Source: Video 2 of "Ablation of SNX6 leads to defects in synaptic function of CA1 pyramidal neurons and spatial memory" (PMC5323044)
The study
The authors study SNX6, a cargo adaptor for the microtubule motor dynein-dynactin, in mouse brain neurons, and its relation to Homer1b/c, a scaffold protein of the postsynaptic density. They use knockout mice, biochemistry, electrophysiology and live imaging.

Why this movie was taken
To watch both proteins together in living dendrites. Cultured mouse hippocampal neurons (genotype not stated for this movie) were co-transfected with mEmerald-Homer1c (green) and mCherry-SNX6 (red) and imaged by TIRF microscopy at 37°C, at about 11-16 days in vitro. Three panels show the same field: merge (left, overlap yellow/orange), mEmerald-Homer1c (middle), mCherry-SNX6 (right). The caption says the field shows proximal dendrites. White arrowheads were added by the authors to mark places of interest. Images were acquired at 2 frames/s; the printed clock runs from 0 to about 348 s (last digit hard to read), and the file has 315 frames, so not every acquired frame may be present. Scale bar 2 µm.

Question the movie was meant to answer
How do Homer1c- and SNX6-labelled structures behave over time in proximal dendrites, and how do the two signals relate to each other?

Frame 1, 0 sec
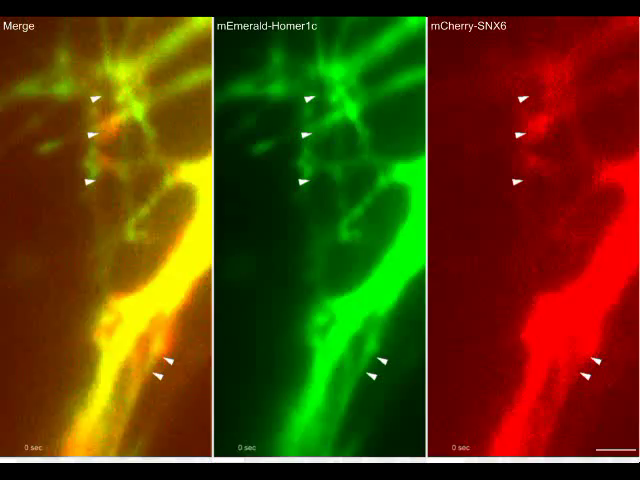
Homer1c is a scaffold of the postsynaptic density. Through its EVH1 domain it binds Shank and group I mGluRs, and its coiled coil lets it tetramerise, so it helps link receptors and the spine's actin to internal calcium stores. It is made largely in the soma and must be distributed along dendrites. SNX6 is a sorting nexin of the endosomal retromer/ESCPE-type coats, and it binds the p150Glued subunit of dynactin, coupling membrane carriers to dynein. Dendritic microtubules have mixed polarity, especially proximally, so dynein could carry such cargo either toward or away from the soma. The movie asks whether the two proteins share structures and move together.

At the start, a thick dendritic shaft is filled with both proteins. Its signal is saturated, so overlap there mainly reflects abundant, probably partly soluble, overexpressed protein and says little about association. The thin processes beside it are more informative: Homer1c outlines a branching meshwork with a brighter node and small swellings, possibly filopodia or spine-like protrusions, while SNX6 is faint in most of them and concentrates in a few patches near the marked sites. There the two signals adjoin and only partly overlap. One frame cannot show whether these patches are mobile carriers or anchored pools.

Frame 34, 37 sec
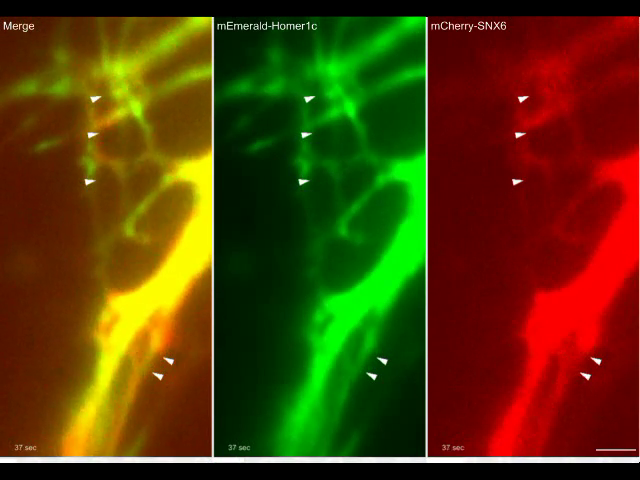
SNX6 redistributes within the thin processes while Homer1c's meshwork stays largely in place. At the middle of the three upper arrowheads, the broad SNX6 patch narrows within about 12 s into a streak about 2 µm long, lying along a Homer1c-labelled strut that leads to the bright node. It is still there, somewhat dimmer, at 37 s. The patch below it thins too, and SNX6 now faintly traces the loops and the hooked protrusion. The two signals therefore share more of the same structures than at the start, so those patches were not fixed anchored pools.

No discrete punctum carrying both proteins can be followed along a track, so this is not yet evidence of dynein-driven co-transport. Carriers spreading along the process could explain the change, but so could a small actin-based veil collapsing onto the strut, or soluble SNX6 diffusing. The hook's tip also re-bends, which probably reflects local actin remodelling. Near the lower arrowheads, SNX6 remains enriched in the bulge beside the shaft.

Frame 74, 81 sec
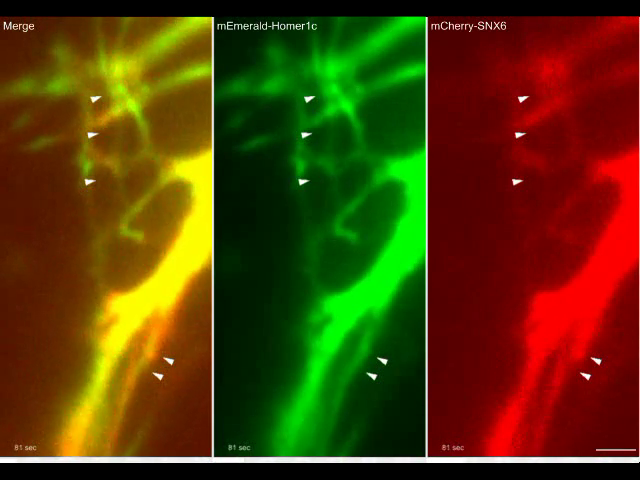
The neuron moves a small structure carrying both proteins away from the bright node. At about 50 s a Homer1c-rich bud leaves the strut near the middle upper arrowhead and enters the open loop, at first at about 0.06 µm/s. It becomes a distinct punctum by 57-63 s, then slows, having gone about 0.9 µm by 74 s as it fades. SNX6 is weaker in it but forms a matching punctum that advances with it. This is not Homer1c signal leaking into the SNX6 channel, because a Homer1c swelling of similar brightness by the lowest upper arrowhead shows almost no SNX6. A faint Homer1c trace leads on toward the cross-strut, where both proteins brighten by about 80 s; the structure may have arrived there, but it was too dim to follow all the way.

Near the lower arrowheads, the SNX6-rich bulge narrows after about 55 s, and its tip slides toward the upper of the two arrowheads together with a brighter Homer1c segment, by about 0.5 µm. These are shared, slow displacements. A slow or pausing membrane carrier could explain them, as could an actin-driven protrusion or a membrane bulge carrying both proteins. The SNX6 streak on the upper strut persists throughout.

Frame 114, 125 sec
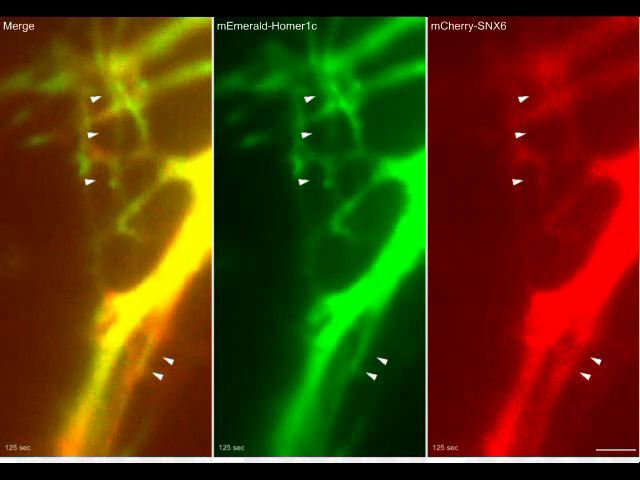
The neuron carries Homer1c and SNX6 together along two thin processes. Beside the lowest upper arrowhead, both proteins concentrate in one spot on the cross-strut at 81-98 s. At about 101-108 s the spot moves roughly 0.6 µm into the open loop, ending about 1 µm from where it formed, and draws out a stalk. The Homer1c and SNX6 tips stay within about 0.2 µm of each other up to 110 s, although SNX6 is weaker; the stalk shortens briefly at about 114 s and extends again by 119-125 s. If the earlier bud is the same structure, it has covered about 2.6 µm at roughly 0.05 µm/s.

Near the lower arrowheads, the SNX6-rich tip passes from the upper to the lower arrowhead by about 105 s, having gone about 1.1 µm since 72 s, at 0.03-0.04 µm/s. The Homer1c process lengthens alongside it and stops slightly short. Afterwards SNX6 becomes more diffuse beyond the Homer1c end.

Both events are shared movement, but slow. In another neuron of this study, a Homer1b- and SNX6-labelled structure paused for tens of seconds and then ran at more than 1 µm/s. The pace and the shortening here suit an actin-driven protrusion at least as well as a dynein run. The upper SNX6 streak meanwhile fades, through dispersal, leaving the TIRF layer or bleaching.

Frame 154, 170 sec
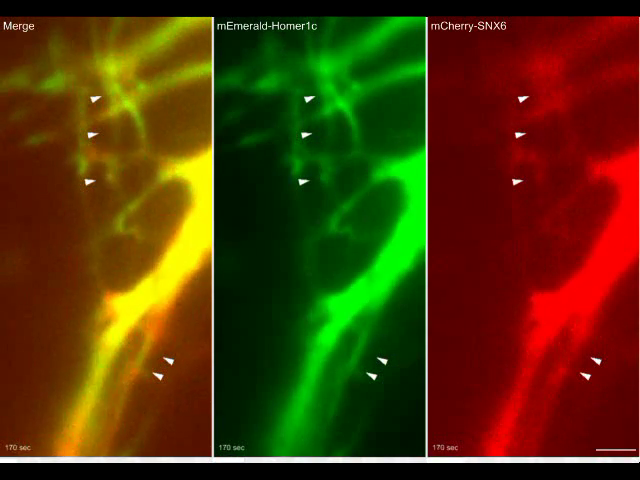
The neuron's short protrusion goes through repeated cycles of retraction and regrowth, and SNX6 moves with Homer1c as it does. The stalk draws back to the cross-strut at about 127-132 s, extends again by 140-145 s, and continues to lengthen and shorten by a few tenths of a micrometre up to 170 s. The SNX6 signal remains weaker but stays on the same stalk. Growth and retraction over ten seconds or so fit a filopodium exploring by actin turnover. They weaken the idea of a carrier on a steady run, because such a carrier would not be expected to return repeatedly to its starting place.

On the strut below the uppermost arrowhead, the SNX6 streak falls to its faintest at about 130-140 s and partly recovers by 147-155 s. Bleaching alone cannot explain a recovery; SNX6 may be re-entering the strut, or the strut may be shifting within the TIRF layer.

Near the lower arrowheads, the Homer1c process holds its shape while SNX6 stays diffuse along it, until a small SNX6 patch begins to condense by the lower arrowhead at about 168-170 s, without a matching Homer1c punctum. The two proteins therefore move together in the protrusion but vary separately here.

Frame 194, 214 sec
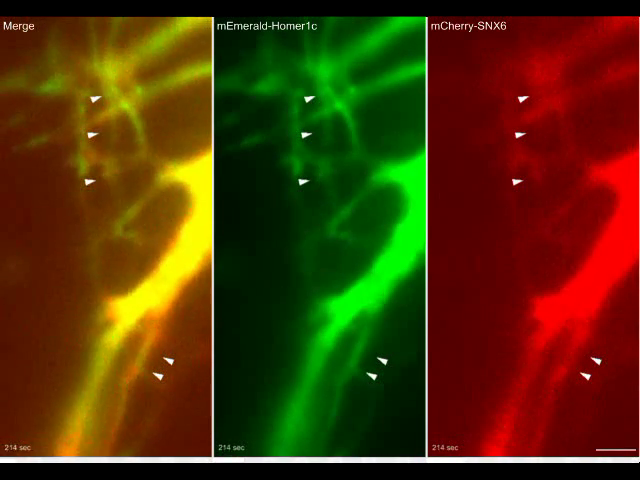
The neuron extends its short protrusion to its greatest length and then withdraws it abruptly. Beside the lowest upper arrowhead, the stalk lengthens slowly from 170 s and is longest at about 203 s; it then shortens by roughly half a micrometre by 214 s, most of it within about 6 s, leaving a blunt swelling at the cross-strut. SNX6 is weak but follows both the slow growth and the collapse, so the protrusion carries both proteins back with it. This is expected if actin turnover drives a filopodium that made no stable contact.

Near the lower arrowheads, SNX6 condenses into a compact focus that peaks at about 180 s and is gone by 190 s. It lies about 0.6 µm beyond the brightest end of the Homer1c process, which forms no matching punctum. SNX6 then lies as a streak along that process at about 199-205 s. Endosomes pausing and leaving could do this, although a membrane fold could also concentrate the signal.

Between the upper and middle arrowheads, SNX6 gathers into a streak that peaks at about 202 s, along a strand where Homer1c is also present, and stays visible at 214 s. Homer1c and SNX6 thus move together in the protrusion, while SNX6 comes and goes separately elsewhere.

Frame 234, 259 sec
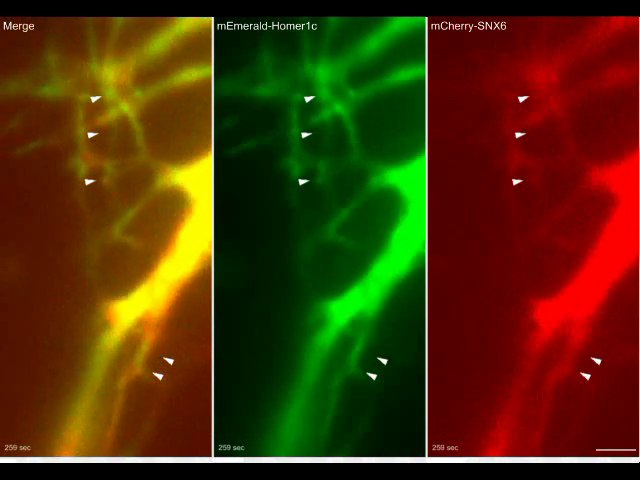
SNX6 again concentrates at the lower arrowhead and then disperses. A compact punctum forms by about 216 s, is brightest at about 232 s and is gone by 244 s, leaving a weak trace along the side process. It lies at the same spot, within about 0.1 µm, as the focus seen near 180 s, and about half a micrometre beyond the brightest end of the Homer1c process. Homer1c forms no matching punctum, so this is the clearest SNX6 focus so far, yet not a paired carrier. It could be SNX6-coated endosomes pausing or clustering, and its return to one spot suggests a favoured site, although a local membrane fold could also concentrate the signal. As SNX6 spreads, the Homer1c process bends and swells toward the lower arrowhead, most clearly by 251-259 s, probably through local cytoskeletal remodelling; the order alone does not show that one change causes the other.

In the upper meshwork, SNX6 still marks the end of the short Homer1c strand between the upper and middle arrowheads, brightening briefly at about 238-241 s. The exploratory protrusion remains a small nub at the cross-strut, apart from brief flickers, and only begins to lengthen again near 258 s.

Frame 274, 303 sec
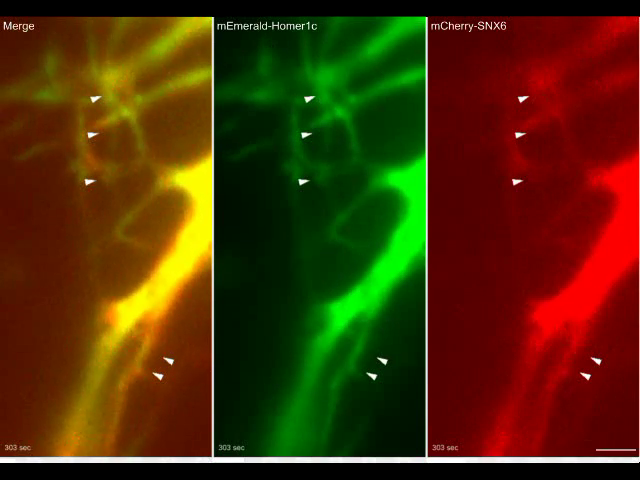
SNX6 collects at two places in the thin processes while Homer1c stays even or declines there, so SNX6 occupancy there changes independently of Homer1c. Between the middle and lowest upper arrowheads, SNX6 forms a compact patch beside the Homer1c strut, brightest at about 290 s, and stretches along it by 303 s, without a matching Homer1c punctum; the neighbouring Homer1c swelling is by now much fainter than earlier. Endosomes accumulating and then spreading could explain the patch, as could a small membrane fold settling into the TIRF layer.

At the lower arrowheads, the Homer1c swelling at the end of the side process dims from about 262 s and has thinned by 278 s. SNX6 stays at the bend and strengthens slightly after about 280 s. The swelling was therefore transient remodelling, not a lasting Homer1c deposit.

The exploratory protrusion re-extends from the cross-strut at about 258-270 s and is largely gone by 280 s, consistent with repeated probing by actin turnover. SNX6 enters it only faintly. The hooked protrusion's tip also opens out. In this interval no bright punctum carrying both proteins travels along either process.

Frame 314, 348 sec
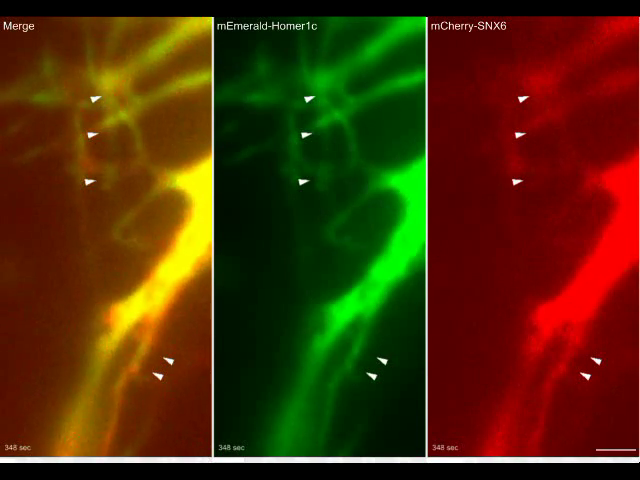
SNX6 gathers once more into a compact spot at the bend by the lower arrowhead. It forms by about 310 s, is brightest at about 331 s, then dims but is still present at 348 s, with a short tail along the side process. Homer1c remains along that process without a comparably bright punctum, and its end near the arrowhead becomes fainter. This is the third such focus, after those near 180 and 232 s, and all three lie within about 0.2 µm of one another. That suggests a recurrent site for SNX6 accumulation, perhaps where endosomes pause, although a bend held close to the coverslip could also favour it.

In the upper meshwork, SNX6 fades from the end of the short strand near the middle arrowhead while Homer1c persists there. The patch farther down the strut stays but weakens, so local SNX6 pools last for different times.

Across the movie, the proteins show two relationships. At about 50-110 s, structures carrying both moved together beside the upper and lower arrowheads, at only about 0.03-0.06 µm/s. At other times SNX6 pools formed and dispersed without Homer1c. The movie does not report which force moved the shared structures.

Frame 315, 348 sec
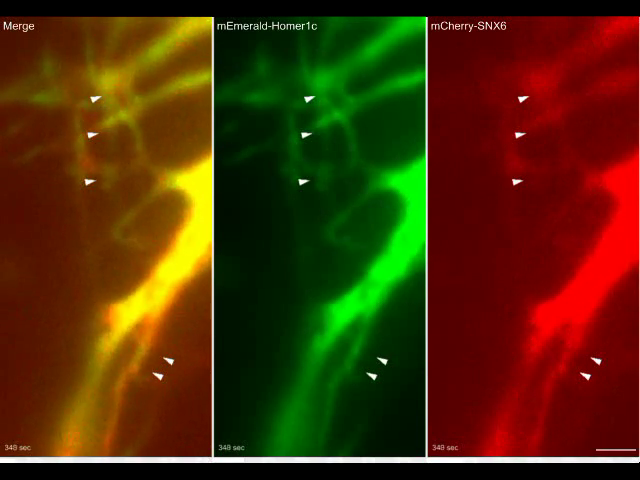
The neuron did not visibly change between these last two frames, which are probably no more than about a second apart. SNX6 still lies as a spot with a short tail at the bend by the lower arrowhead, and Homer1c still runs along the same side process with no matching punctum. In the upper meshwork, the weak SNX6 patch on the strut and the Homer1c network also stay in place. The small differences in SNX6 texture are no larger than frame-to-frame noise.

In another neuron of this study, a structure carrying Homer1b and SNX6 ran at more than 1 µm/s between pauses, so a bright carrier in mid-run might have shifted noticeably here, and none did. The SNX6 at the bend is therefore probably paused or pooled at this moment, but so short an interval cannot rule out slow, intermittent or faint carriers. The movie ends with the two proteins sharing processes. Their earlier joint displacement remains visible evidence of movement together, while the motor behind it remains unknown.

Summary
Homer1c is a postsynaptic scaffold that must be distributed along dendrites, and SNX6 can link endosomal membranes to dynein-dynactin through p150Glued (PMC2714578), so the two might travel together. In this neuron both proteins fill a thick shaft, too saturated to interpret, and share the thin processes beside it. At about 50-110 s, structures carrying both proteins moved together at two sites. By the upper arrowheads, a doubly labelled bud left the strut below the node at about 50 s and advanced about 0.9 µm before fading at about 74 s. A doubly labelled spot then brightened on the cross-strut and moved about 1 µm into the next loop by 108 s. By the lower arrowheads, an SNX6-rich tip slid about 1.1 µm from one arrowhead to the other at 72-105 s while the Homer1c process lengthened with it.

The upper structure then behaved as a protrusion. It shortened and regrew several times with both proteins in it, was longest at about 203 s, collapsed by 214 s and re-extended at 258-270 s. SNX6 also changed alone: the upper streak faded by 140 s and partly recovered, and a compact focus formed by the lower arrowhead at about 180, 232 and 331 s.

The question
The movie shows that Homer1c and SNX6 occupy the same thin processes and, at two marked sites, move together. SNX6 is weaker in the upper structure, but its position matches Homer1c within about 0.2 µm during the main advance, and a Homer1c swelling of similar brightness nearby contains almost no SNX6, so channel leakage does not explain the match. The movements were slow, about 0.03-0.06 µm/s. In another neuron of this study, a structure carrying Homer1b and SNX6 paused and then ran at more than 1 µm/s. The movie therefore supports association and joint displacement, but it does not show that dynein drove it. Slow carriers, actin-driven protrusions or shifting membrane could each move both proteins. Position relative to the soma is not given, so direction stays unknown. Elsewhere SNX6 formed pools without a Homer1c punctum, so the association is partial, and overlap of overexpressed proteins does not demonstrate binding.

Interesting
SNX6 condensed three times at one spot by the lower arrowhead, within about 0.2 µm and without Homer1c condensing there. Endosomes may pause at this site, perhaps at a cytoskeletal junction. I am fairly sure of the recurrence but unsure of the cause, since membrane height could contribute. Imaging SNX6 with an endosome marker, a microtubule marker and a membrane-targeted fluorophore, with and without dynein inhibition, would separate these.

The bud may have crossed the loop, joined the cross-strut and continued to the next loop as one structure, about 2.6 µm in all. Confidence is moderate, because it was faint when it reached the cross-strut and both proteins were already there. Brighter tagging of Homer1c or photoactivating the bud would test it.

The Homer1c/SNX6 spot became the tip of a protrusion that extended and withdrew. Homer proteins can bundle actin when condensed with Shank and SAPAP in vitro (PMC10322149), so a Homer1c-containing structure might take part in building such a protrusion; this is a guess. A soluble filler and an actin label would show whether the proteins are concentrated there or merely fill it.

